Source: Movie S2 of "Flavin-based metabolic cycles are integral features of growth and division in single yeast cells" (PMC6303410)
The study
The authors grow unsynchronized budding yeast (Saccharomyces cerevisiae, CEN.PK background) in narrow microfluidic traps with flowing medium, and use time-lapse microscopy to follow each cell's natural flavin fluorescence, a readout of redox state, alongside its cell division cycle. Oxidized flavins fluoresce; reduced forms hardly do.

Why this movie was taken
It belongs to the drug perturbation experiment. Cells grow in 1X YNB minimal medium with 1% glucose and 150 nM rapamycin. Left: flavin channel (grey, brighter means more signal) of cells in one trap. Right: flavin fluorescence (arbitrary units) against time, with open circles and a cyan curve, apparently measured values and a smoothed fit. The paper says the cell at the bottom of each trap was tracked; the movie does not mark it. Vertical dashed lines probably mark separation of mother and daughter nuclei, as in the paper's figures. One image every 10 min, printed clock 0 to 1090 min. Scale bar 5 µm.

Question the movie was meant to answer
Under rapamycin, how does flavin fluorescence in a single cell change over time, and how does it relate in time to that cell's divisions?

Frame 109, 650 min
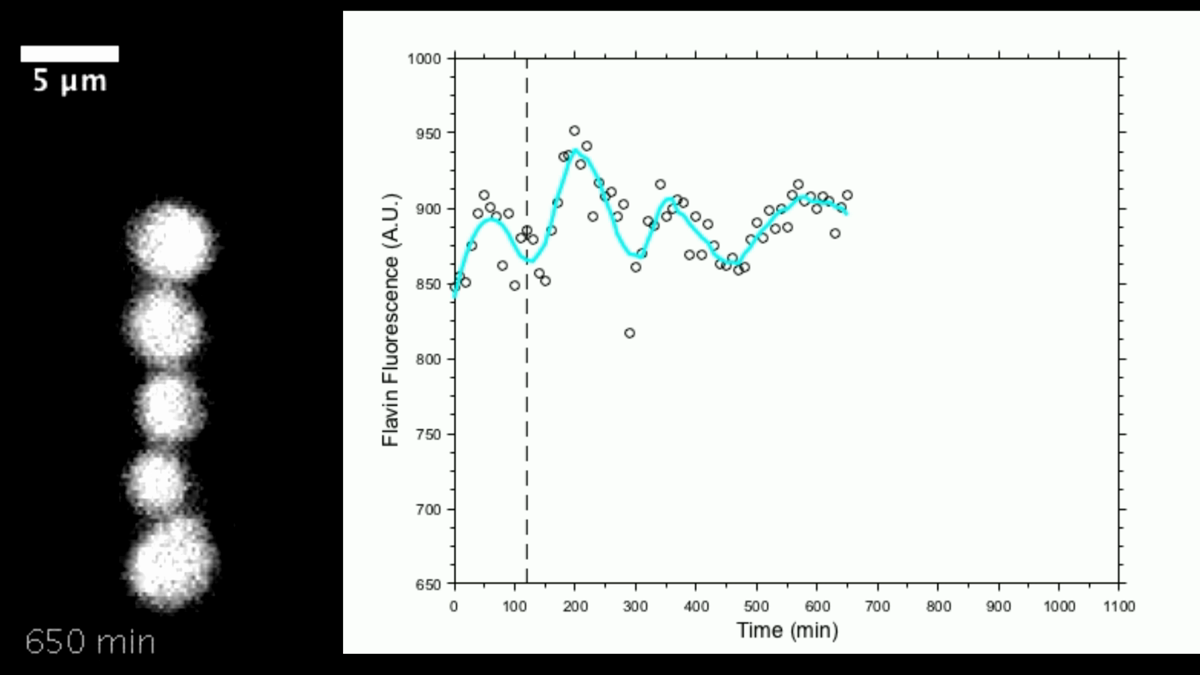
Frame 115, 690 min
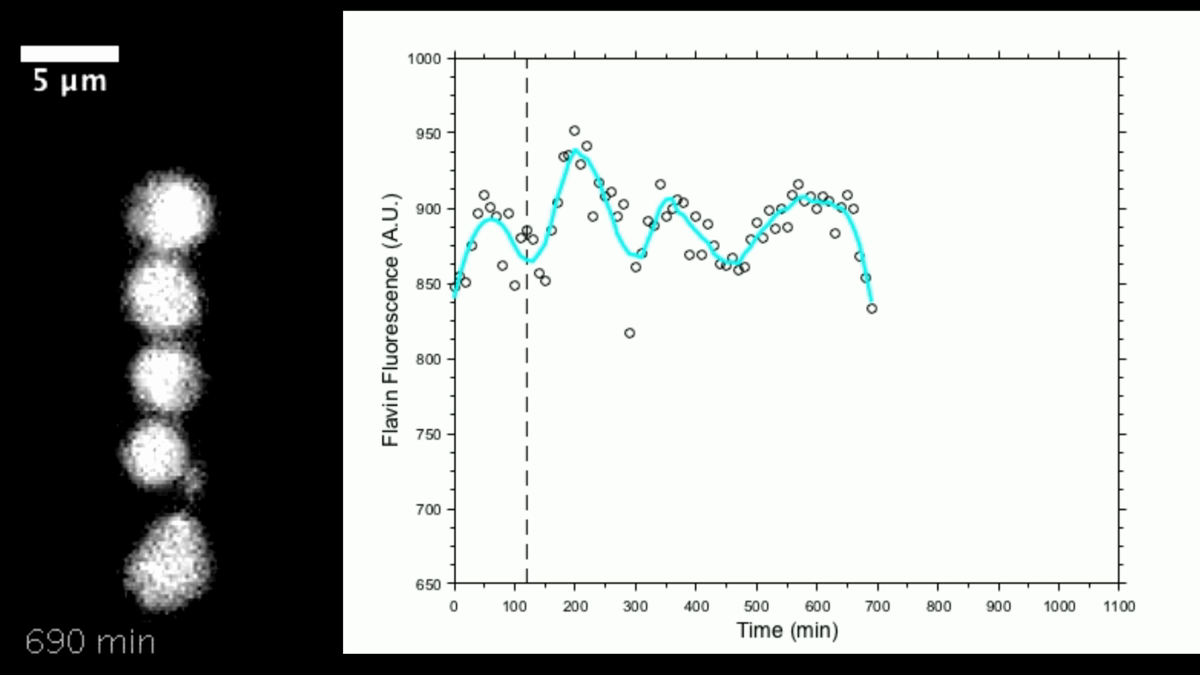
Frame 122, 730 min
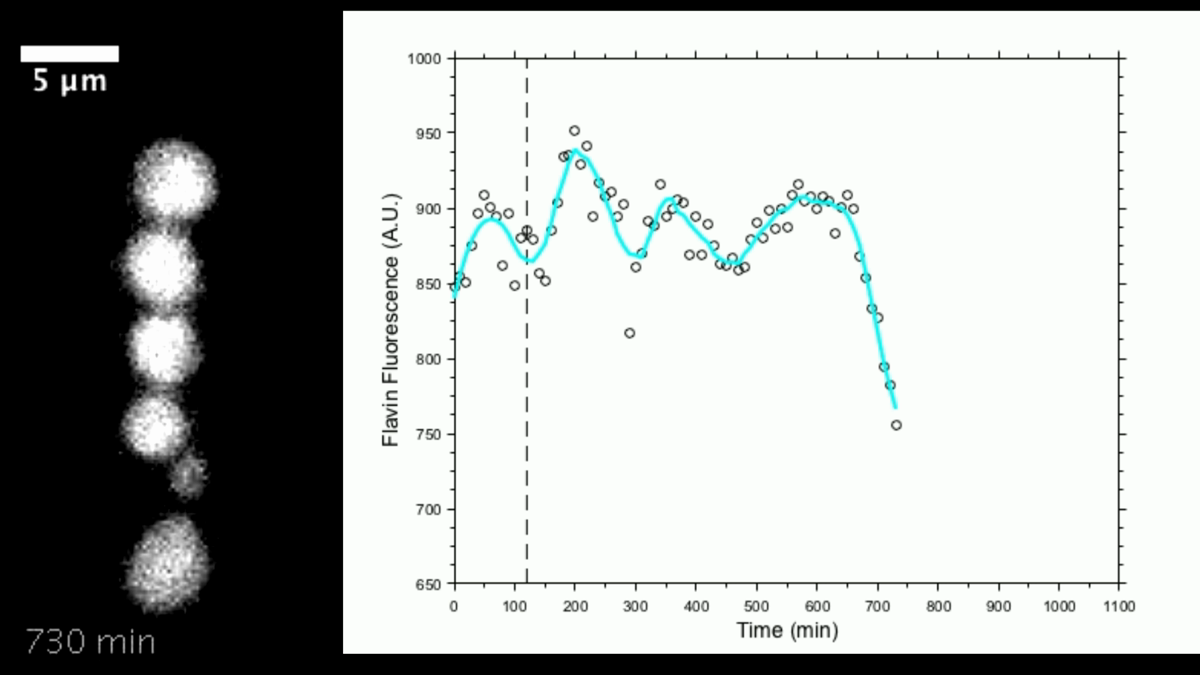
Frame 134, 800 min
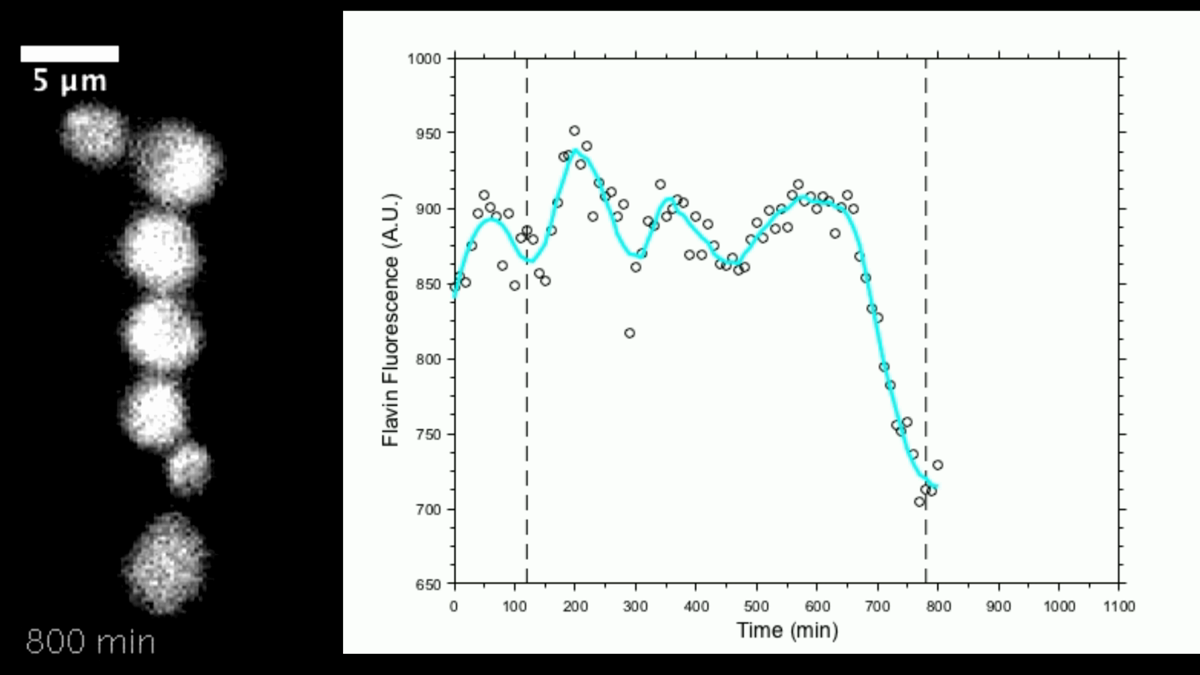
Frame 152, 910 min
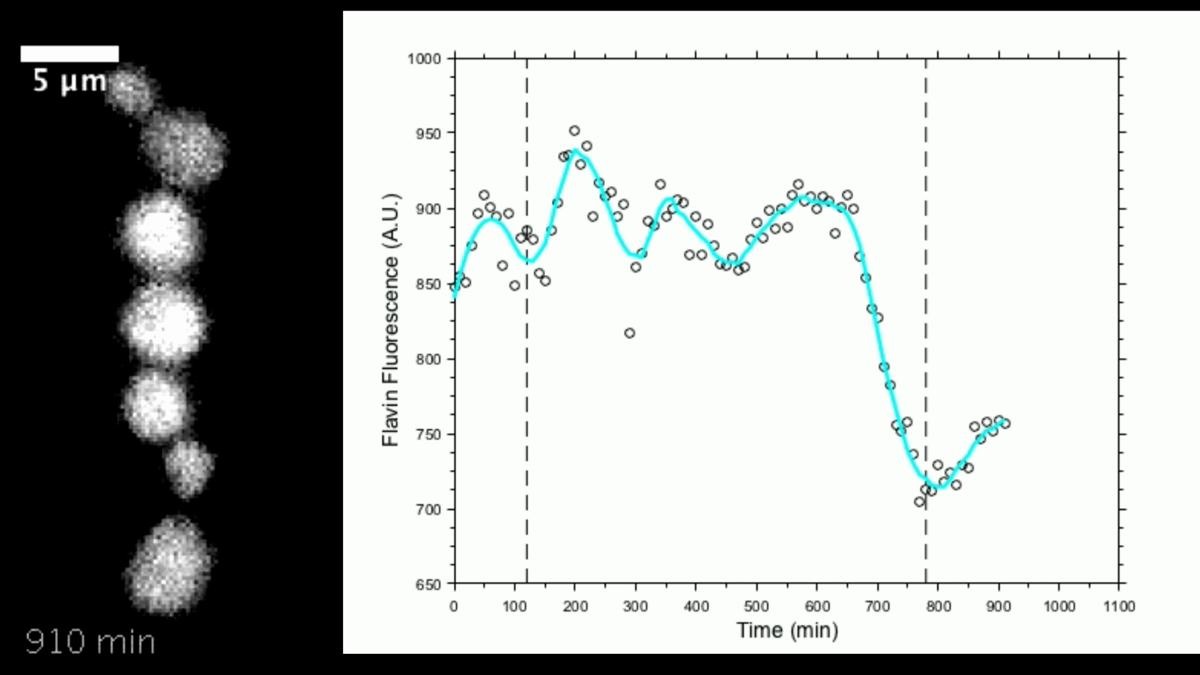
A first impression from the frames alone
A deep flavin loss accompanies the second budding and is not recovered within 300 min. Seen: the reading falls from about 909 units (650 min) to about 705 (770 min), far below every earlier trough. A small body appears beside the cell at about 660-690 min, and a division is marked at 780 min. The signal climbs back only to about 800 by 1090 min. The cells above stay bright, so a lamp change is unlikely, and the cell stays dim through several changes of outline, so tilt alone is a poor explanation. The first marked division came with a fitted dip of only about 30 units. Known: reduced flavins barely fluoresce, but the signal also depends on the amount of flavoprotein. Inference: an ordinary redox swing may be superimposed on a step loss of flavoprotein or mitochondria, through transfer to the bud, mitophagy (which TORC1 inhibition can promote) or reduced synthesis. Alternatively, the cell entered a long reduced state. The cell dims strikingly on the display, so if the readings include a constant background, the true fractional loss exceeds 22%.

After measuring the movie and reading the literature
Budding yeast cell dims deeply, recovers slowly
One rapamycin-treated yeast cell lost about a fifth of its flavin brightness while making its second bud and regained only about 40% of that in five hours, but falls this deep and recoveries this slow also occur in drug-free cells of the same paper.

What could not be tested comes first: nothing here separates redox state from flavin amount, so the cause is open. The control that could be run, drug-free cells, came out against a special effect.

The observation is real. The tracked cell falls from about 900 to 714 units as its second bud grows, reaches bottom around the 780 min division mark, and is at 790 by the end. The bottom-cell pixels follow the plot with a correlation of 0.97. The three neighbours above stay steady, excluding a lamp change. The cell narrows by about 18% and its edge softens, but at equal earlier size, with an equally soft edge, it was about 150 units brighter. It happened at one of this cell's two divisions; the first dip was 27 units and brief. The topmost cell also dims while budding, so not all cells above stay bright.

Depth is near normal. Drug-free Movie S1 loses 19% at two of nine divisions and the cyt1-delta cell of S4 20% at one of five, against 21-24% here, the largest of 16 scored. Slow recovery is uncommon but not unique: less than half regained within 100 min at one of two S2 divisions, one of eight in S1, none of four in S4. S1's slow case took 305 min to half recovery. Supplementary Fig. S5D, drug-free on urea, falls about 28% across two divisions and stays low for about 700 min. Under rapamycin, Fig. S7E shows the same kind of event, S7B recovers, and S7D is ambiguous. Thus two of five dividing rapamycin cells with raw traces show it clearly. S3, without dividing, stays low from 540 to 745 min and then recovers.

Was material lost? Mother plus bud falls to 0.62-0.84 of its starting total at 770-800 min and returns to 0.98-1.16 by 1090, depending on the unknown background. The bud holds 20-43% of the mother's deficit. Transfer alone is therefore too small and permanent loss unnecessary, although these sums are approximate because bright pixels clip. The mother's mean remains low while her size returns, so dilution or slow rebuilding is possible.

Best reading (inference, about 70%): an ordinary division trough combined with slow baseline drift and regrowth. The paper states that troughs mark nuclear separation and plots such long low states, but detrends with an order-7 polynomial before analysis. What remains is one more described case; the authors' raw traces could give its true frequency.

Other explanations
1. Step loss of flavoprotein or mitochondria (mitophagy, partition, less synthesis): about 15%, untested. For: mean stays about 114 AU low after footprint recovers; Fig. S7E stays low about 800 min. Against: the pair total dips then returns, which permanent loss alone does not predict; the bud holds only 20-43% of the mother's deficit at 770 min, so transfer alone does not suffice; drug-free Fig. S5D shows a similar long drop.
2. Geometry (narrower, turned mother): main cause about 10%, contributor likely. For: footprint -18%, r = 0.77-0.82 with AU. Against: about 150 AU lower at matched footprint.
3. Lamp, focus or scaling: under 3%. For: edge is softer at the trough than just before (14.7 vs 11.9 px). Against: neighbours steady; equally soft edge at 110-140 min with AU 867.
4. Sick cell: about 5%. Against: it divides, regrows and partly recovers.
5. Mask change at budding: under 5%; a fixed disc inside the cell also falls, 243 to 165.

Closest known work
PMC6303410 (source, opened) is nearest: the S2 plot itself, and Fig. S7E under rapamycin and Fig. S5D without drug, show comparable long low states in other cells, plotted without comment. Left as new: only an explicit description and size/bud accounting of one more cell.
PMC9970877 (opened by keyword passages): NAD(P)H oscillates with the yeast cycle, stops when biosynthesis is blocked, and oscillations run in non-cycling cells. Same: division-linked redox rhythm. Differs: NAD(P)H; no lasting flavin drop seen in the passages read.
PMC2935372, PMC7757876, PMC8700587 (search openings only, not opened): cycling-culture reporters and rapamycin/mitophagy background; no flavin step seen.

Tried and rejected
A check's radial size measure failed (empty sectors); discarded for the half-maximum footprint. My first reading, that slow recovery set this rapamycin cell apart from untreated ones, was dropped after scoring every division and opening Fig. S5. In S4 the lowest body after about 900 min is a new bud, so its pixels were not compared. Display sums before the fall are clipped, so plotted AU were used for the mother; bud values rest on the display calibration. Lasting mitophagy and rapamycin-specific claims are not kept.

